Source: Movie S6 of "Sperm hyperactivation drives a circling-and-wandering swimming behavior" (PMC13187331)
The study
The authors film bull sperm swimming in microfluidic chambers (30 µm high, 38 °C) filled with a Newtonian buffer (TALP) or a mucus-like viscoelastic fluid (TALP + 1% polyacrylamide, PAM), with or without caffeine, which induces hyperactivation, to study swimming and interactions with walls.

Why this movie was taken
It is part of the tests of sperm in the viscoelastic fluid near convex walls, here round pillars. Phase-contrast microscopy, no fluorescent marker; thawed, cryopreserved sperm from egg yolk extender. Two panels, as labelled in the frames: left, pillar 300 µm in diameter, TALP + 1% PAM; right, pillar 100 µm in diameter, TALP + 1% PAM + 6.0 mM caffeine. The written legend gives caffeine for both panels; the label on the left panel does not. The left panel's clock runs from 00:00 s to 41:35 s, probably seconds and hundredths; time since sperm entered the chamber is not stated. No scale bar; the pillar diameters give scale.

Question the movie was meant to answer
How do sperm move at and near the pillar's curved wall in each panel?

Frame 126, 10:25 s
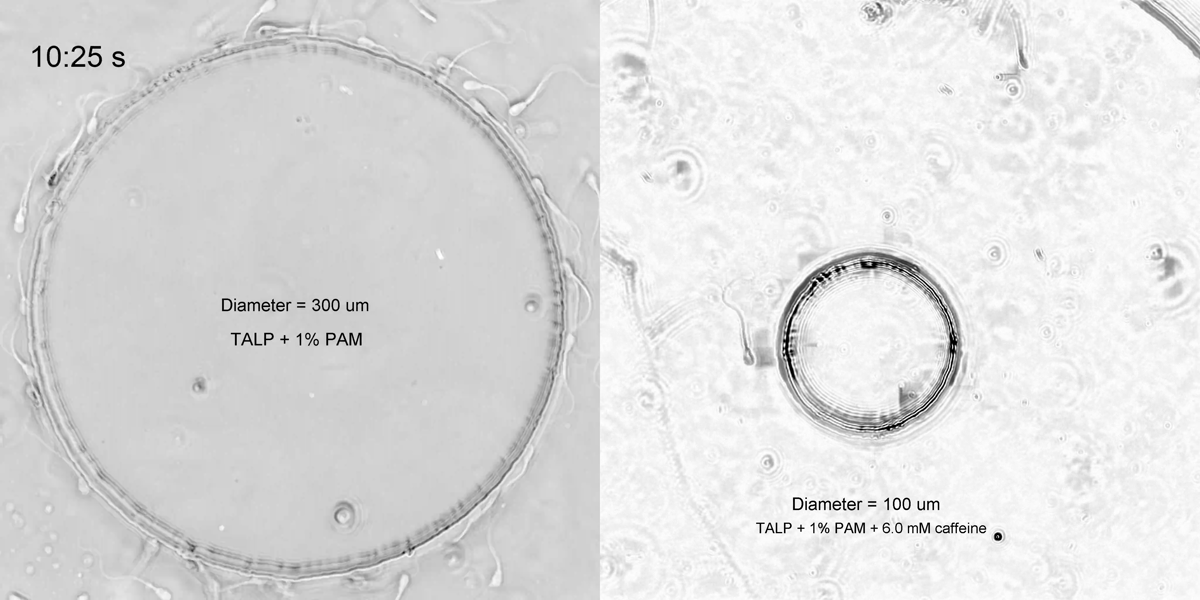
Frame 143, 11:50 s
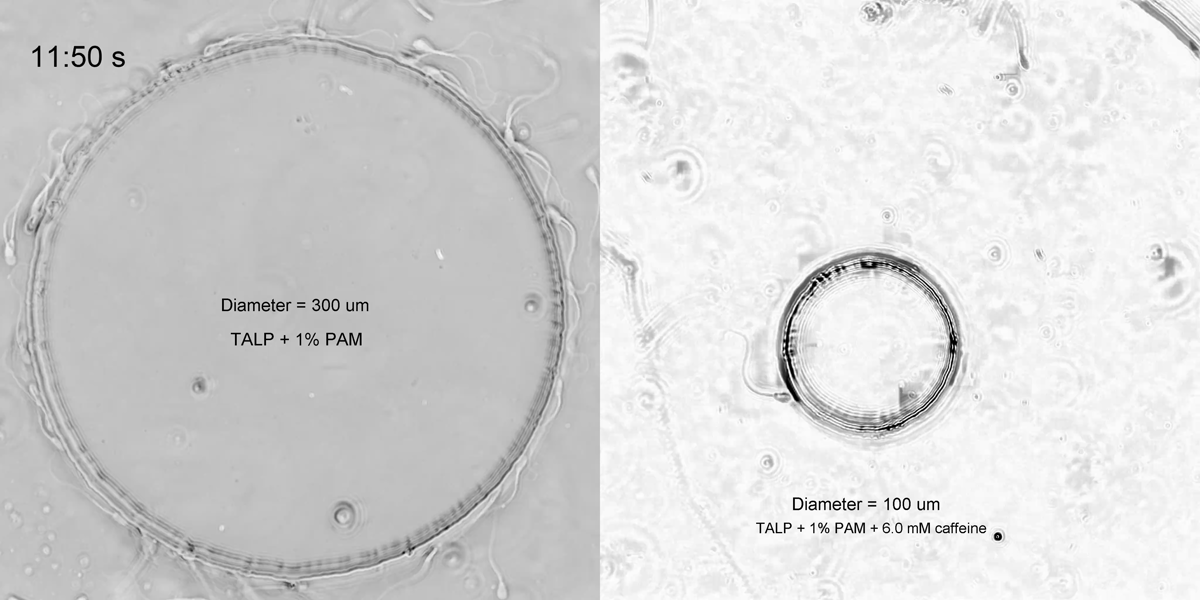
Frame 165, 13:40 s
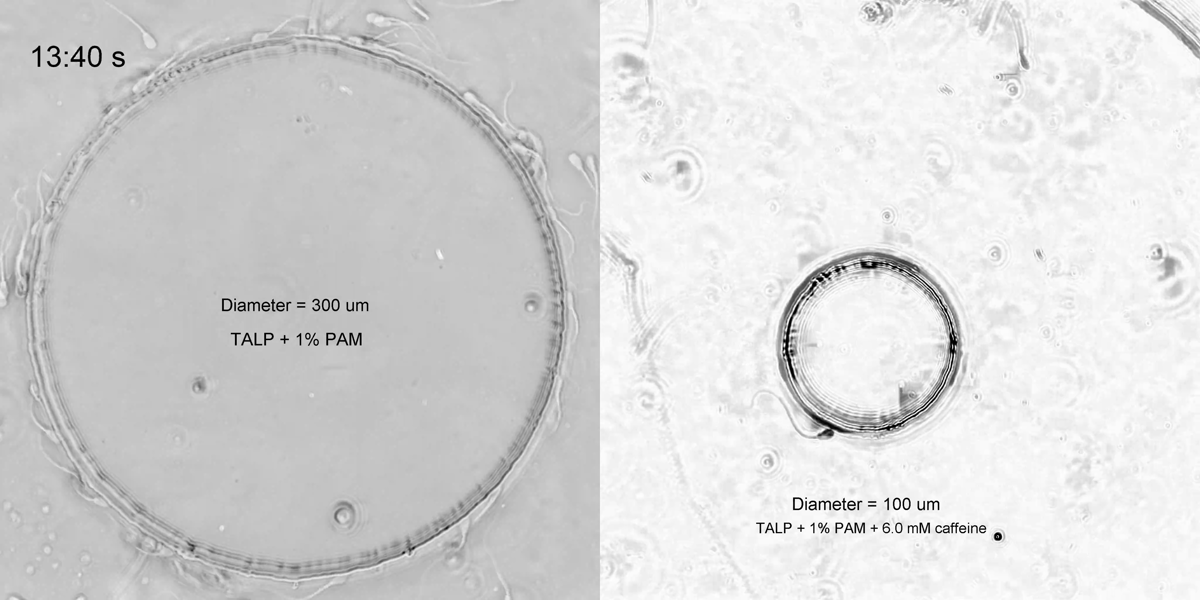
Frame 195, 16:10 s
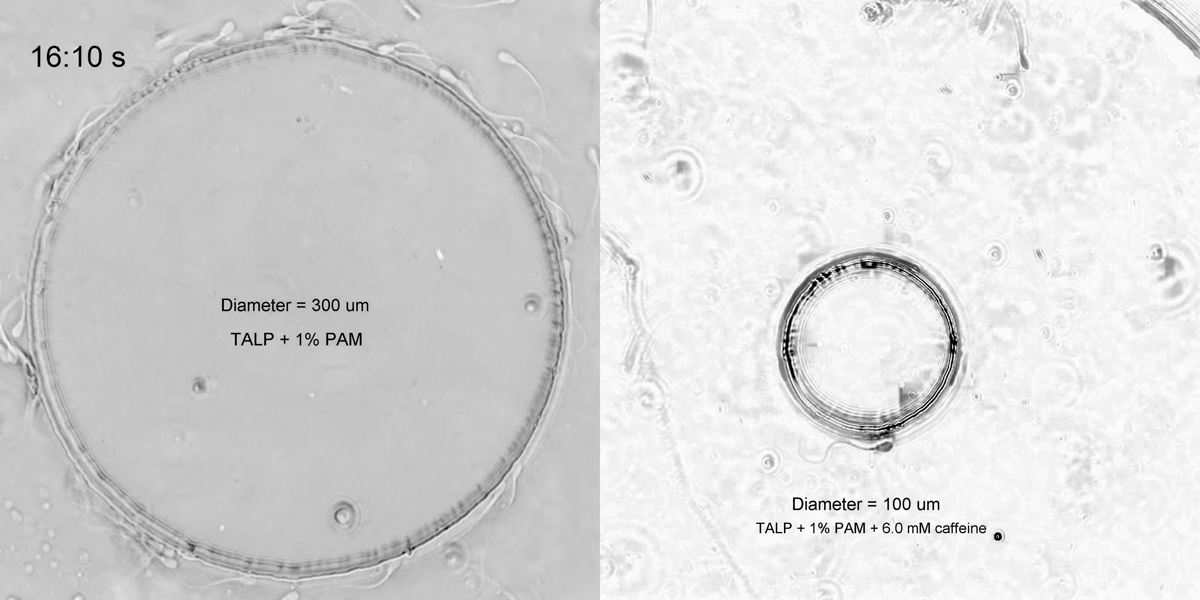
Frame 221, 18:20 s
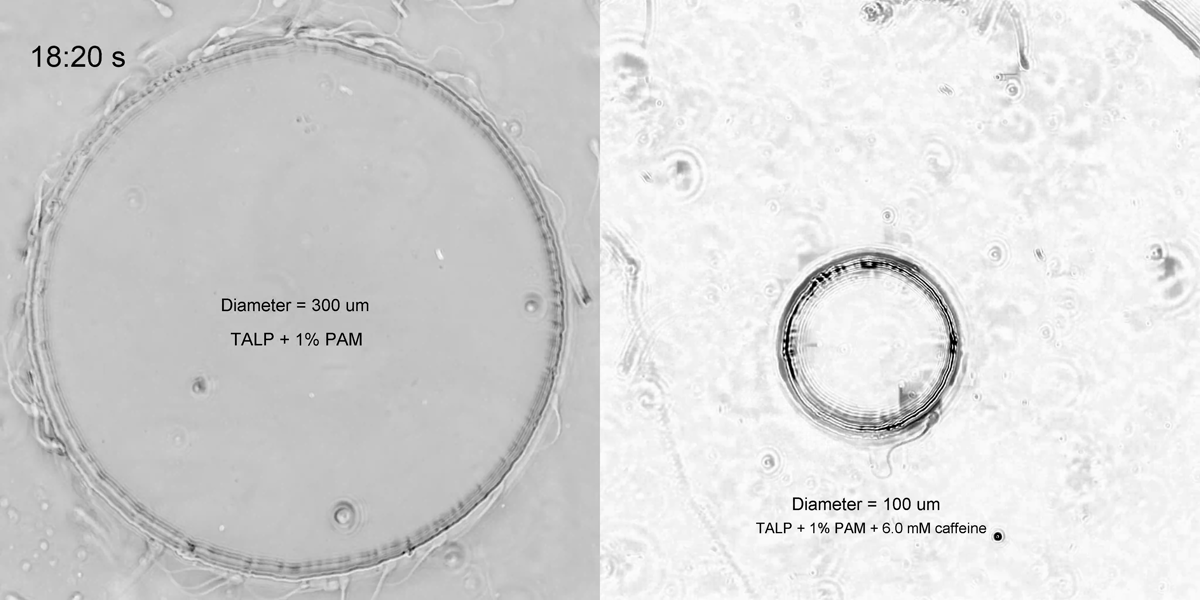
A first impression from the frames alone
A collision may reverse a sperm's turning sense, and the reversal may persist after it leaves the wall. Seen: this sperm reaches the rim almost end-on and stalls. Its broad bright head becomes small and dark as it turns clockwise (about frames 143-165). It later swims down the right flank off the wall, and its path keeps bending to its own right at gaps growing from about 10 to nearly 40 µm. Other clockwise arrivals near the top bend to their left and leave. Right turning that continues well off the wall is hard to assign to head contact. Inference: impact rolled the flat head and flagellum, putting the opposite face up, so the same asymmetric beat now turns the cell the other way. PAM, known from other work to suppress rolling, could then preserve the new state. If so, the wall sets later steering as well as guiding the cell. Alternatives are a change of height, long-range fluid coupling, or mistaken identity while passing crowded neighbours.

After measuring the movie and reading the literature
Sperm hits pillar, then turns the opposite way
One bull sperm that was turning left hit a round pillar nearly head-on, changed appearance within a few frames, and then turned gently right along and just off the wall; the source paper already reports contact-linked reversals of this kind, and the cause in this cell was not seen.

A sperm with a lopsided tail beat curves to one side; rolled half a turn, the same beat should curve it to the other. The first reader suspected that hitting a pillar did this to one bull sperm in mucus-like fluid. The tests that would prove it, which face of the head is up and how high the cell swims, cannot be made from these frames, and other end-on arrivals were not counted.

What is seen holds for one of one cell followed. Before contact it curved left, 86±7° over 61 µm, and was already turning more than 34 µm from the wall. It met the rim almost end-on and stalled with its tail outward while another sperm slid beneath. Its bright head became small and dark: brightness fell from about 33 to 13 between frames 143 and 147 and stayed low through frame 343. It followed the wall clockwise, moved off, and curved right: 17-41° over about 110 µm in four phase-matched readings of the one track. Against lasting steering, turning beyond about 27 µm is not established: -4±10° in one fit, and one of four last steps goes left. The new path is also gentler (radius 160-360 against 41 µm), so this is a change of sign, not a mirror image.

The cause is inferred. A roll is likeliest, but crossing tails hide it. The lasting blur suggests a change of height. In Movie S7 one labelled cell does the opposite, by eye from blurred clockwise to sharp counterclockwise, yet its head brightness does not separate the two states. In the main movie 0 of 25 clockwise windows are bright against 13 of 78 counterclockwise; but 65 of 78 counterclockwise windows are not bright either, dark values do not differ, and windows are not independent cells. Height is therefore an even bet. PAM's role was not tested.

Most of this is in print. The source paper states that temporary rolling at the contact point reverses chirality, and shows it in Fig. 4b, Fig. S10b and S7. Earlier work reports that infrequent rolls reverse circling in bull sperm and that the upward face sets it in mouse sperm. Fig. S11, on pillar trajectories, was read about only in the main text. What remains is one example in the CCW-to-CW direction, with right turning that continues a short way off the wall, and an untested link between turning sense and focus. A z-stack during one reversal would settle it.

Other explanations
1. Roll in place, same height: explains the sign change, not the lasting blur. About 25%.
2. Unchanged left bias, held CW by wall contact or fluid coupling: predicts left turning on leaving; right turning is seen at 10-27 µm. Long-range coupling is not excluded, because turning beyond 27 µm is near error. About 12%.
3. Mistaken identity: crowding at 139-165, sparse waypoints at 178-187 and 193-201 with frames 196-199 unusable; tail continuity argues against it. About 7%.
4. Head lastingly edge-on without a reversed beat: dark twin images fit, but ring and broad views alternate. About 8%.
5. Pre-impact turn inflated by debris: the cell brushes a dot at about 128-134, but left turning began earlier (52±20°). Could account for part of the difference in radius.
6. Exposure artefact: overexposed frames dropped, the rest matched to the median, neighbouring CCW heads remain bright. Unlikely.
The head already had a dark outline and doubled tail at frames 96-116, unlike its neighbours, so its height or tilt may have differed before contact.

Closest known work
Nearest: PMC13187331 (source, opened): rolling at pillar contact reverses chirality; its example goes CW to CCW and ends in entrapment.
PMC8387022 (bovine, opened by keyword): infrequent rolling switches CW and CCW circling 'without significantly changing the curvature'; no pillar collision in passages read; here the radius does change.
PMC4354980 (mouse, opened by keyword): head sidedness matched circling direction without exception in >50 cells; sparse rolls reverse it; surface irregularities named as a possible trigger.
PMC6023239, PMC4667638: abstracts only; chiral memory of rolling; slither swimming at a surface.
Left as new: one example in the CCW-to-CW direction whose right turning continues at gaps of 10-27 µm, and an untested association of turning sense with head focus.

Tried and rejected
- Kymographs: too crowded to follow this cell; hand waypoints used.
- Polynomial headings depend on the window because of wobble; phase-matched headings used as a check.
- S2 tracks hide handedness against focus; S1 has no wall event.
- S7 head brightness: did not separate before from after.
- Automatic thumbnails contain false tracks and neighbours; the dark-value comparison shows no difference.
- Not done: count of other end-on arrivals; the first reader's statement that other clockwise arrivals bend left and leave was not checked; right panel not used.

